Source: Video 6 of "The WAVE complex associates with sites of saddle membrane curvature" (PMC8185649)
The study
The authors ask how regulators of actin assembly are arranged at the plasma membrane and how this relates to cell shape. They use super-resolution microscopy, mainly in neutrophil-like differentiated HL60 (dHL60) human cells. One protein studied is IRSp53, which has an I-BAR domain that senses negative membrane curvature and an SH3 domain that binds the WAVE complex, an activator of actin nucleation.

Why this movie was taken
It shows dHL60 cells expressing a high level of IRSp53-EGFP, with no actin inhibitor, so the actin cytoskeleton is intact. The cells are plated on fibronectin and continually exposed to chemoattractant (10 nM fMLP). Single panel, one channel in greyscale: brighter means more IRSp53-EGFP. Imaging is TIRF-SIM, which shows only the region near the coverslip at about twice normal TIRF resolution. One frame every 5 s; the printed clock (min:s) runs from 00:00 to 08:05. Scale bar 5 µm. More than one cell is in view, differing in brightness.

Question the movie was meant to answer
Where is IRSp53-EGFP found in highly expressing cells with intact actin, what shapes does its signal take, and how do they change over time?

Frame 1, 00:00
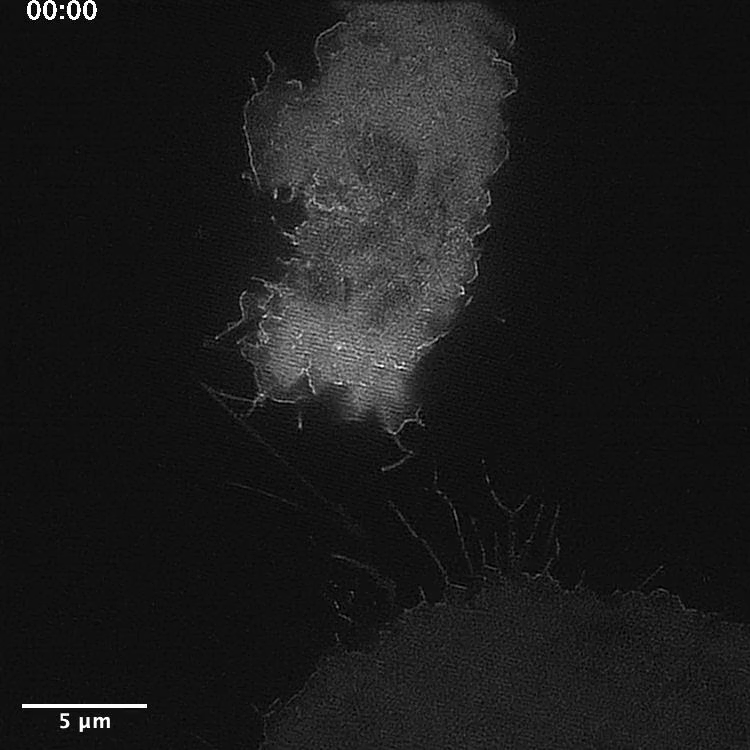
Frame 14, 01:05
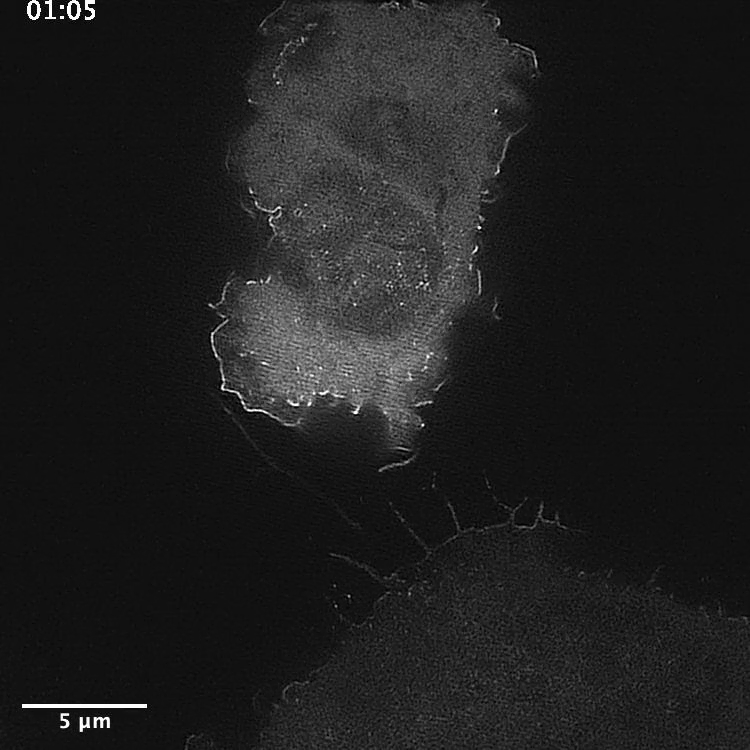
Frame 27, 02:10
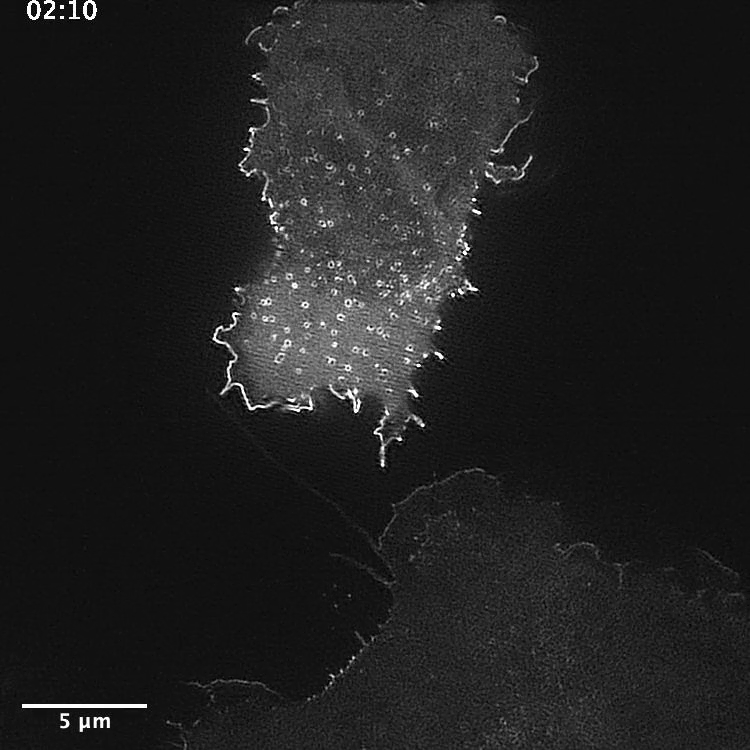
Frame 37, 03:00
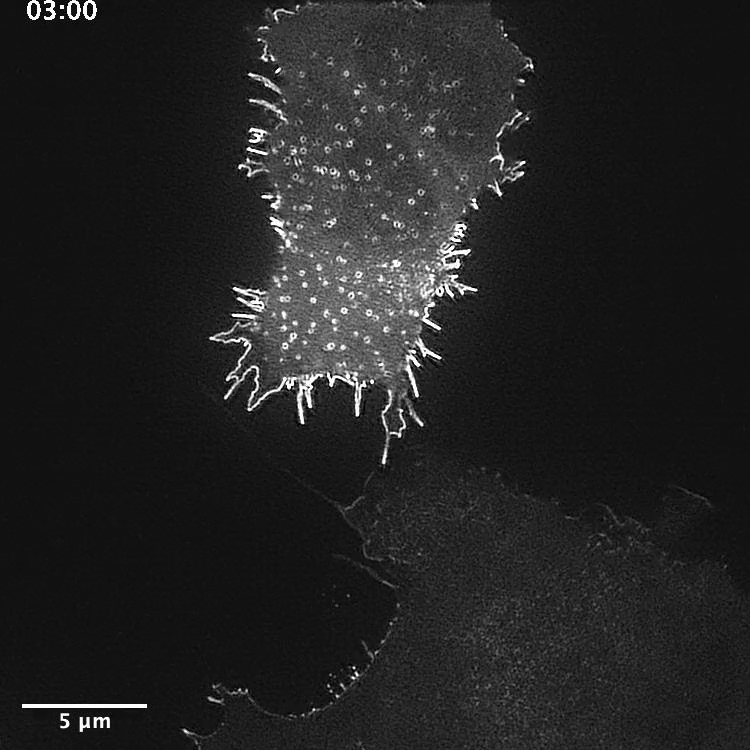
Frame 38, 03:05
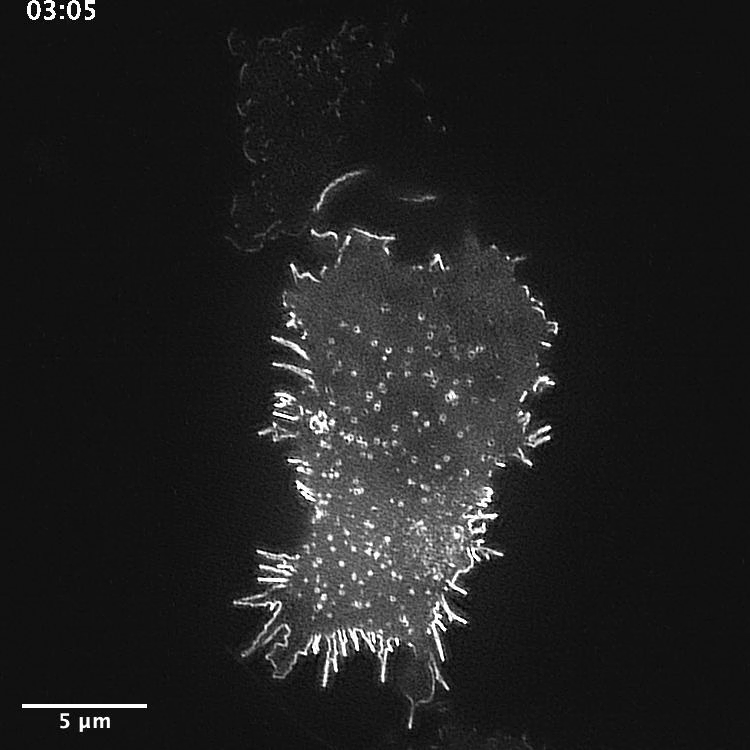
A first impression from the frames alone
IRSp53 rings switch on almost together across the cell as spreading stops, with actin intact. Seen: sparse puncta gather under the mid-body from about 00:45. Between about 01:25 and 02:10 hollow rings then appear over most of the visible footprint, with no clear front spreading from one edge. Lobe spreading ends in the same interval and the rim turns bright and angular. Known: IRSp53 senses curvature and binds WAVE. Inference: a cell-wide variable such as membrane tension, PIP2/Cdc42 signalling or cortical push may cross a threshold that lets many small inward deformations acquire an IRSp53 collar. The background does not explain why onset is cell-wide. A focus change is an alternative, but the neighbour's thin rim does not sharpen in parallel.

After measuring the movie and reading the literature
Curvature-protein rings appear together across one cell
In one neutrophil-like cell carrying a lot of IRSp53, with no actin drug added, about a hundred tiny IRSp53 spots and rings appeared across its underside, mostly within the same half to one minute and shortly after the cell stopped spreading; the cause was not tested.

First, what could not be tested. This is one event in one cell; no other movie opened has high IRSp53 with intact actin, and there is no membrane, actin or tension channel. The cause is therefore open.

IRSp53 senses negative membrane curvature and binds the WAVE complex. The source paper already reports that cells with much IRSp53 form rings without an actin drug, and titles this movie 'induction'. The question here was whether the rings come on together.

Largely, they do. Persistent interior spots appeared at about 1.8 per frame before 01:35 and 10.8 per frame in the next five frames; 54 of 119 fell in one five-frame window, against at most about 39 for even births. Onsets fitted without a detection threshold have a median at frame 19 (01:30), with half between 01:15 and 01:40. I checked that this was not forced by the fit: with longer rises allowed the clustering remains, and 61% of onsets lie in seven frames against 32% in a simulation with evenly spread onsets. Focus and drift are unlikely causes.

Several results narrow the claim. Individual rises are often slow and numbers climb until about frame 46, so this is a ramp, not a switch. Two threshold-type measures show the upper end slightly later (rho -0.35 and -0.24), while change-points and half-rise times show no gradient; a strong front is absent, a weak delay is not excluded. Spreading ended before the rings, not with them. Only a quarter to a third of objects pass a strict hollowness test. The rim brightens sector by sector.

A fall in membrane tension or cortical support after protrusion stalls is plausible: I-BAR protein forms protein-rich domains on tubes at low tension, and stretch release gives many IRSp53-marked evaginations in fibroblasts, the nearest known case. But protrusion returned after frame 38 while rings stayed near peak number for over a minute. The latrunculin movie looks similar, though its rings spread as a front, so transient actin loss remains a serious rival. Settling of the ventral membrane may explain part of the mid-body signal, but not the lower lobe, whose diffuse level was steady.

The paper shows rings and their diameters in ten cells but, in what I read, including Figs 2, 3, 6 and 7, not their timing. What is left as new is the timing in one cell: a new case of a known kind.

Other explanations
1. Transient loss of cortical F-actin, spontaneous or from illumination stress (about 25%). For: after latrunculin, V2 shows a stalled edge, bright angular rim and ventral rings. Against: filopodia-like structures grow in the same interval and sheets protrude again from frame 38; V2 rings spread as a front (birth vs x rho 0.39, p~1e-15). No actin channel.
2. Ventral membrane settling into the TIRF layer (about 20%). For: dark mid-body patches fill in and the first puncta lie there; mid-body level rises 70 to 96, mostly after frame 27. Against: in the lower lobe, already bright with a flat diffuse level, 21 of 38 births fall in frames 20-24. Not excluded for the mid-body.
3. Focus or SIM reconstruction change (about 3%). Debris width unchanged; background noise falls without a step.
4. Uniform brightening crossing a detection threshold (about 7%). Threshold-free onsets still cluster, but individual rises are often long, so slow brightening does contribute to the birth burst.
Separate question, what the rings are: ends of ventral filopodia rather than invagination necks. For: edge filopodia grow at the same time, and full-length IRSp53 filopodia are 300 nm wide with lateral IRSp53. No membrane channel to decide.

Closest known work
Nearest: PMC10569792 (opened at passages): stretch release in fibroblasts makes many ~100 nm evaginations recognised by IRSp53, which recruits WAVE/Rac/Arp2/3 and flattens them. Same: many IRSp53-carrying deformations after a whole-cell mechanical change. Different: imposed stretch, dorsal side, smaller, cleared within minutes. Left as new: onset without an imposed trigger, on the ventral side of a neutrophil-like cell, its timing and minutes-long persistence, in 1 cell.
PMC8185649 (source, opened): same cells and rings; presence and size, not timing.
PMC4634128 (opened at passages): I-BAR domain forms protein-rich domains on tubes at low tension; vesicles, no cell-wide onset.
PMC6385187 (opened at passages): IRSp53 filopodia 300 nm wide with lateral IRSp53; no ring onset in the passages returned.
PMC8505629 (opened at passages): low membrane tension promotes BAR-protein assembly (FBP17, MTSS1L) in cancer cells; not IRSp53 rings.
PMC5943408 (abstract only): IRSp53 needed for CLIC/GEEC endocytosis; single sites.

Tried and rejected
Ring-template matching missed most rings visible by eye; replaced by blob tracking plus change-points. Worry that the 14-frame rise limit created the clustering: tested with longer rises and a simulated null, clustering survives. Radial spread from the mid-right puncta: rho 0.02, p=0.83. Focus, drift: rejected. Synchronous rim switch: true only in the pooled trace, not by sector. Dim neighbour: detections fluctuate 28 to ~120 at low signal to noise, no use as a control; it kept advancing (113 to 173 um2). Blob counts in V5 and V7 unreliable, so only viewing was used.

